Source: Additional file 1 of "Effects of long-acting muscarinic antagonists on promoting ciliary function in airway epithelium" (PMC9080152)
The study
The authors test whether long-acting muscarinic antagonists, inhaled bronchodilators used for asthma and COPD, affect ciliary function in airway epithelium, using treated mice, cultured mouse trachea and human bronchial epithelial cells.

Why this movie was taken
It is the vehicle control for the in vivo experiment. Wild-type female BALB/c mice received PBS alone intranasally once a day for 7 days; a companion movie shows mice given glycopyrronium. The trachea was removed on day 8, opened and placed luminal face down in medium containing 0.2 µm red fluorescent polystyrene beads and 0.5% methylcellulose, which raises viscosity and steadies the beads. Beads beneath the epithelium were filmed from below with an inverted fluorescence microscope (20x objective) at room temperature. Single greyscale panel: the beads are the fluorescent marker, and the tissue is not labelled. The bar at the right edge is an intensity scale. Scale bar 70 µm. The frame interval is not stated and no clock is printed.

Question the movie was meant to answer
How, if at all, do beads move near the tracheal surface of a PBS-treated mouse, in what direction and how fast?

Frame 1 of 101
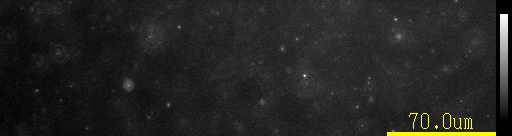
The system is the lining of a mouse trachea, here serving as a pump whose cilia are not seen directly. Multiciliated cells, interspersed with secretory cells and underlain by basal cells, each carry a tuft of motile cilia. Axonemal dyneins burn ATP to slide the microtubule doublets and bend each cilium. Planar polarity aligns the effective strokes, so in a healthy trachea neighbouring cells together drive fluid and mucus toward the larynx. In other work on airway epithelium, acetylcholine acting on muscarinic receptors, especially M3, can raise calcium and quicken the beat, which is why a muscarinic antagonist might slow clearance. This mouse received only PBS, so no drug should be blocking that signalling, and its flow sets the baseline.

The fluorescent beads report how the fluid beneath the inverted epithelium moves, in a medium whose methylcellulose adds viscous load and damps Brownian jitter. They are scattered through the fluid as sharp points and as broad, ringed discs, the latter probably beads or small clumps above or below the focal plane, where flow speed may differ. The sharp beads are round rather than streaked, so they moved little during one exposure, but this does not show that the fluid is still. Whether the cilia are driving directional flow needs later frames.

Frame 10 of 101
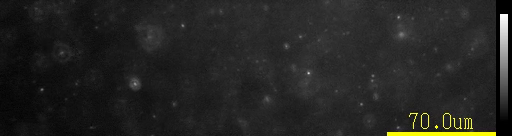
The tracheal lining appears to be pumping: the fluid beneath it flows one way across the field. Nearly all the trackable beads advance together in small steps, about 2 to 4.5 µm in total by frame 10, roughly 0.2 to 0.5 µm per frame. Brownian motion would scatter them in all directions, so the shared course points to flow, probably from many multiciliated cells with aligned effective strokes. Without a frame interval this gives no speed per second, and without a marked larynx end the direction cannot be called clearance-ward.

The flow is not uniform. One compact ringed bead outruns most sharp ones, while a large, diffuse disc hardly moves. Stage drift would shift everything equally, so this favours shear, with some particles in faster fluid and others in near-still fluid or stuck to a surface.

One small ringed disc behaves differently: it shuttles back and forth by about 2.5 µm along the line of flow, roughly once every four frames, and goes nowhere. Neither steady flow nor convection would reverse it so regularly. A particle caught on a beating ciliary tuft would, although video compression also repeats every four frames, so more cycles are needed. No cilia are visible, and convection could still contribute to the current.

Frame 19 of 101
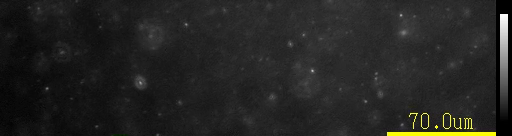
The tracheal lining is probably sustaining the same directional pumping, since the fluid keeps flowing one way without pausing or reversing. Over these nine frames most sharp beads advance about 2 to 4 µm, or 0.2 to 0.4 µm per frame, close to the earlier pace. Their tracks show no strong pulsing, as expected if many unsynchronised cilia, moving viscous fluid, average into a smooth current.

The flow also varies across the tissue: beads along one side of the field move about one and a half times as fast as those along the other, and the course tilts gradually from one end to the other. Because sharp beads share roughly one focal depth, this corrects my emphasis on depth alone. Patchy ciliated-cell density or slightly different stroke orientation could explain this, as could chamber geometry or convection. Two large blurred discs hardly travel, so they may be stuck to a surface or in near-still fluid.

The small ringed disc keeps shuttling 2.5 to 3 µm along the line of flow every three to four frames. A dim disc right beside it stays still, so the motion is local to that particle, as it would be if a ciliary tuft were rocking it.

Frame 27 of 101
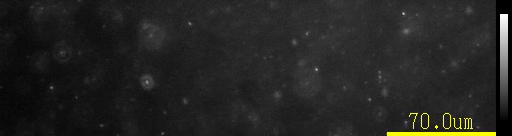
The fluid under the tracheal lining keeps flowing one way at much the same pace, so the pump is probably running steadily. Most sharp beads advance about 2 to 4 µm in eight frames, 0.25 to 0.5 µm per frame, without stalling or reversing. The same side of the field remains faster and the course still tilts toward one end. This persistence suggests a stable flow pattern, perhaps set by fixed ciliated-cell density and stroke orientation, though chamber geometry or slow convection could also hold it steady.

The fast ringed bead travels about 4 µm while its halo gradually widens. It is probably drifting out of the focal plane, perhaps because the current has a slight vertical component or because a clump is settling. A focus shift is less likely, as neighbouring sharp beads stay sharp. The large diffuse discs still barely move, fitting attachment to a surface or near-still fluid.

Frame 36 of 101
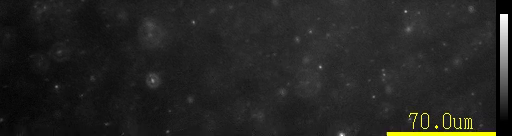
The tracheal lining is probably still driving a smooth, viscous current, one that brings new fluid into view as it carries other fluid along. Over nine frames most sharp beads advance about 2 to 4 µm, roughly 0.2 to 0.4 µm per frame, again without reversing. A very bright bead or clump enters across the edge on the faster side, moving with its neighbours, so the current extends beyond this patch of tissue.

A short row of closely spaced beads keeps nearly the same arrangement as it travels, so fluid a few micrometres apart moves almost in parallel. Such laminar transport is expected at this small scale in viscous medium, and it would blend the strokes of many cilia. The side-to-side speed difference persists, at about 2 µm against 3 to 4 µm.

The ringed bead keeps moving, but its halo now widens little, so any vertical drift is slight. The small ringed disc again swings nearly 3 µm to and fro along the line of flow, close to once in four frames, without net advance. Its rhythm has slipped by roughly a frame against the four-frame compression cycle since the start, which favours real movement, probably a particle held on a beating ciliary tuft.

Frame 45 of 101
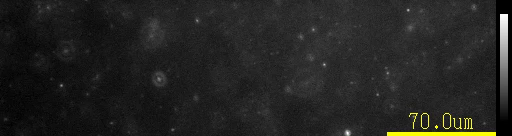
The tracheal lining is probably still pumping at an unchanged pace. Over nine frames most sharp beads advance about 2 to 4 µm, or 0.2 to 0.45 µm per frame, without reversing. The side-to-side speed difference and the gradual tilt in course also persist, so any underlying pattern of ciliary drive has not visibly changed.

The small ringed disc is not carried off with this current. It keeps swinging about 3 µm along the line of flow every four frames, and the midpoint of its swing also shifts forward by 1 to 2 µm, as if its attachment were giving a little. The dim disc beside it stays put. A particle rocked by a beating tuft and pulled by the surrounding flow would probably move like this.

One hazy spot within the large diffuse disc slides about 3 µm with the current as the rest stays almost in place. That disc is therefore probably overlapping objects at different depths, some carried by flow and others attached or in near-still fluid. Moving and stationary particles so close together argue against stage drift, though not against convection.

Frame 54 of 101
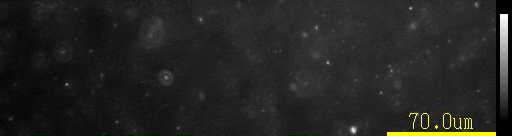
The tracheal lining is probably still driving the same steady current. Over nine frames nearly all sharp beads advance about 2 to 4 µm (0.2 to 0.45 µm per frame), without reversing and with the same side of the field faster. The ringed bead covers about 4.5 µm, so no change in drive is evident.

Depth also seems to matter, alongside position across the tissue. The ringed bead outruns the sharp beads nearby, which cover about 3 to 4 µm. The hazy spot passing the large diffuse disc moves about 3 µm, against about 2.4 µm for the nearest sharp beads. These blurred beads may therefore lie in a faster layer, perhaps closer to the cilia, although the focal height is unknown. The ringed bead's halo hardly changes, so it stays at nearly one depth.

The midpoint of the small ringed disc's swing slips back by about 2 µm while the swing itself continues at about 3 µm every three to four frames. It has thus returned to its earlier place without ever stopping, which fits a particle on an elastic attachment, still being rocked by a ciliary tuft, better than backflow, since its neighbours continue forward.

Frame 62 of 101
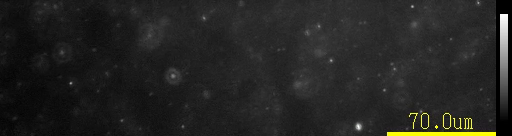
The tracheal lining is probably still pumping steadily, since the current carries sharp beads about 1.5 to 3.5 µm in eight frames (0.2 to 0.45 µm per frame), without reversing and with the same side faster. The ringed bead covers roughly 4.5 to 5 µm. That may be slightly quicker than before, but it is close to measurement error and no general speeding up accompanies it.

In the large diffuse disc nearest the ringed bead, a hazy lobe slides about 2.5 to 3 µm out past the edge while the central spot stays in place. This supports overlapping particles at different depths, one in moving fluid and another attached or in near-still fluid.

The small ringed disc still swings about 2 µm along the line of flow without net travel. The large disc's fixed part trembles too, by under 1 µm, and over the movie so far the two have drifted out of step, so each has its own rhythm. Neither compression nor a shaking stage would give neighbouring particles different rhythms. Two particles resting on separate ciliary tufts, each beating at its own rate, probably would, so this is the closest sign of beating the beads have given.

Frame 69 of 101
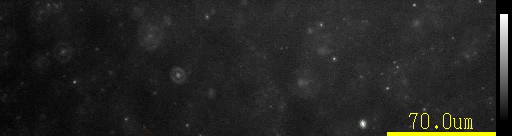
The tracheal lining is probably still pumping at an unchanged pace, since the current carries sharp beads about 1.5 to 3.5 µm over seven frames (0.2 to 0.5 µm per frame), one way and without reversing. The same side of the field stays faster, with the very bright clump there covering about 3.4 µm.

The ringed bead advances about 3.4 µm, so its slight quickening in the last note was not sustained and was probably measurement error. It matches the clump although it lies farther from the fast side, and sharp beads at about its own position across the tissue cover only about 2.5 µm. Position alone therefore does not explain its lead, and a faster layer at another depth remains likely. The hazy lobe leaving the large disc moves a little over 2 µm, much like the nearest sharp bead, so it adds no support here.

The large disc's centre stays in place, and the small ringed disc keeps swinging about 2 µm to and fro, as particles held at the epithelium and rocked by beating tufts probably would. Convection could still contribute to the current.

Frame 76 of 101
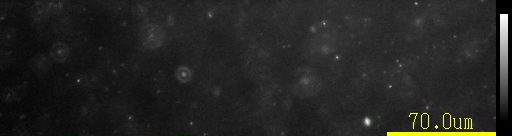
The tracheal lining is probably still supplying force continuously, because the viscous current keeps its pace and one-way course. At this scale fluid has almost no inertia, so flow would fade quickly without ongoing drive, whether from cilia or from residual convection. Sharp beads advance about 1.5 to 3 µm over seven frames (0.2 to 0.4 µm per frame), without reversing. They still move faster along the same side of the field, and their course still tilts from one end to the other.

The ringed bead covers about 3.4 µm, against about 2.5 µm for sharp beads at its own position across the tissue. The gap is small for one interval, but it has the same sign as before.

The small ringed disc swings forward and back by about 3 µm every three to four frames; its backward slip in the last two frames is the return half of one such swing, not a recoil or an eddy. Its neighbours go forward throughout, so the reversal belongs to that particle, probably because a beating ciliary tuft is moving it.

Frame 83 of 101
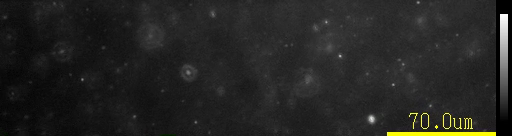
The tracheal lining is probably still pumping at an unchanged pace: over seven frames the current carries sharp beads about 1.5 to 3 µm (roughly 0.2 to 0.4 µm per frame), one way and without pausing. The bright clump covers about 3.2 µm and the ringed bead about 3.4 µm. The ringed bead lies farther from the fast side, where about 2.4 µm would be expected, so its lead again suggests a faster layer at another depth. The side-to-side speed difference also persists.

The small ringed disc swings forward by about 3 µm and back again, twice within these seven frames, and ends with its midpoint almost where it began. A repeated swing along the line of flow fits a particle riding on a beating ciliary tuft better than a single recoil of a springy tether. The cilia themselves are not visible, and if they beat faster than the frames are taken, the four-frame rhythm would be a stroboscopic alias rather than the true beat. The broad disc on the slower side stays in place while neighbouring beads advance, as an attached particle would.

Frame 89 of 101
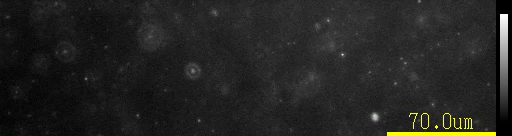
The tracheal lining is probably still pumping at the same pace, since over six frames the current carries sharp beads about 1 to 2.5 µm (0.2 to 0.4 µm per frame), one way and without pausing. The bright clump covers about 2.6 µm and the ringed bead about 3.1 µm, and the side-to-side speed difference persists, so the pattern of drive has not visibly changed.

The small ringed disc edges back, jumps forward by roughly 2.5 to 3 µm, edges back again and then jumps forward once more. Some jumps coincide with grainier, freshly coded frames, so compression must be considered. Earlier in the movie, however, the forward extreme fell in other frames, and nearby discs and drifting beads show no comparable swing. The movement is therefore probably real, a particle rocked by a beating ciliary tuft. The apparent fast advance and slow return should not be read as effective and recovery strokes, because sparse sampling of a faster beat can distort both.

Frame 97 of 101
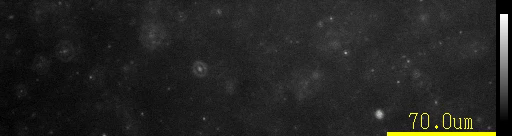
The tracheal lining is probably still pumping at the same pace. Over eight frames the current carries sharp beads about 1.5 to 3.5 µm (0.2 to 0.4 µm per frame), one way and without pausing. The side-to-side speed difference and the tilt in course persist, so this PBS-treated tissue shows steady directional transport throughout the movie so far. Aligned ciliary strokes are the likely driver, though a contribution from convection is not excluded.

The ringed bead covers about 4.3 µm, against roughly 3.4 µm for the bright clump on the faster side and about 2.8 µm expected at its own position. This lead has repeated in every interval, so a faster layer at another depth is likely, although which side of focus it lies on is unknown.

The small ringed disc swings to and fro twice more, by 2 to 3 µm, with almost no net travel. Persistence of the swing beside smoothly drifting beads supports a particle held on active cilia rather than one that is merely stuck.

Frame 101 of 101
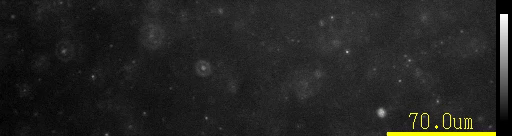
The tracheal lining is probably still pumping unchanged as the movie ends. Over four frames the current carries sharp beads about 0.7 to 1.6 µm (0.2 to 0.4 µm per frame), one way and without pausing. The bright clump covers about 1.7 µm and the ringed bead about 2.3 µm, so the ringed bead's lead repeats and a faster layer at another depth remains likely. The small ringed disc completes one more swing of nearly 3 µm and returns, again fitting a particle rocked by a beating ciliary tuft.

Across the movie, this PBS-treated tissue shows sustained directional transport, roughly 20 to 50 µm over 100 frame steps, with a stable side-to-side gradient. Planar-polarised multiciliated cells, averaging many strokes through viscous medium, are the likely source. No cilia are visible, but two attached particles rocking at different rhythms are probable, indirect signs of beating; convection could still add to the flow. Speed per second needs the frame interval, clearance direction needs a marked larynx end, and any muscarinic effect needs the glycopyrronium comparison.

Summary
The mouse tracheal lining probably works here as a pump. In planar-polarised multiciliated cells, dynein-driven cilia beat with aligned strokes, and viscous fluid averages these into a smooth current. No cilia are visible, but the beads probably report both flow and, in two places, beating.

From frame 1 to 101 the current ran one way without visible pauses or reversals. Beads travelled roughly 20 to 50 µm per 100 frame steps, with a median near 0.3 µm per frame. Once the beads' changing position is allowed for, the pace stayed within a few per cent. Beads along one side travelled about 1.6 times as far as those along the other (40 against 25 µm), and their course tilted by about 20° from one end to the other.

Some blurred discs stayed put among moving beads, which argues against stage drift. One small ringed disc swung 2 to 3 µm along the line of flow throughout, about once every 3.9 frames, without being carried off. Residual convection could have added to the current, but would not drive such a swing.

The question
The movie answers this partly. Beads near this PBS-treated trachea move steadily and together, at about 0.2 to 0.5 µm per frame, along gently diverging courses (frames 1, 27, 62, 83 and 101). Direction is consistent within the field, but no larynx end is marked, so transport cannot be called clearance-ward. Speed per second needs the frame interval. As a guess, a study with the same bead method shows 4.4 s traces and reports about 6.7 µm/s in untreated mouse trachea (PMC7590254); if these 100 steps also spanned 4.4 s, the median here would be about 7 µm/s.

The single glycopyrronium field, measured the same way, moves at about 0.65 µm per frame against 0.30 here, so it shows no slowing. One field each, with frame intervals not stated, cannot establish a drug effect.

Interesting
1. Two attached particles rock in place, the small ringed disc at about 0.254 cycles per frame and one large disc, by 1 µm or less, at about 0.27 (frames 1–101). They drift out of step with each other and with the four-frame compression cycle, while other fixed discs stay still, so neither compression nor a shaking stage explains them well. They probably sit on separate beating tufts. The rate may be a stroboscopic alias of a faster beat: cilia in the same preparation beat at about 11 to 19 Hz (PMC7590254). Confidence is fairly high for the small disc's movement, moderate for the large disc's and for the cause. Test: film the same spots at 300 frames per second, then arrest the cilia.

2. The current bends toward its slower side (frames 1–101). This could be part of a larger swirl, set by patchy ciliated cells, locally rotated stroke polarity or recirculation in the dish. The bend and gradient are certain, the cause is not. Test: map flow across the whole trachea, then stain cilia and basal-foot orientation, with a cilia-arrested control.

3. The ringed bead covered about 50 µm, against roughly 35 µm expected for a bead at its position, and led in every interval. Fluid at its depth probably moves faster, perhaps nearer the cilia. Confidence is moderate, because only one bead shows it clearly. Test: track beads at measured distances from the epithelium.

4. Other blurred discs stay fixed while neighbours pass. They are unlikely to be stuck to the dish floor, because in the same method beads are tracked 0.5–2 mm above it (PMC7590254), too far to appear as small discs. Attachment to the epithelium or residual mucus is a guess. Test: label mucins, locate the discs in depth and wash with a mucolytic.

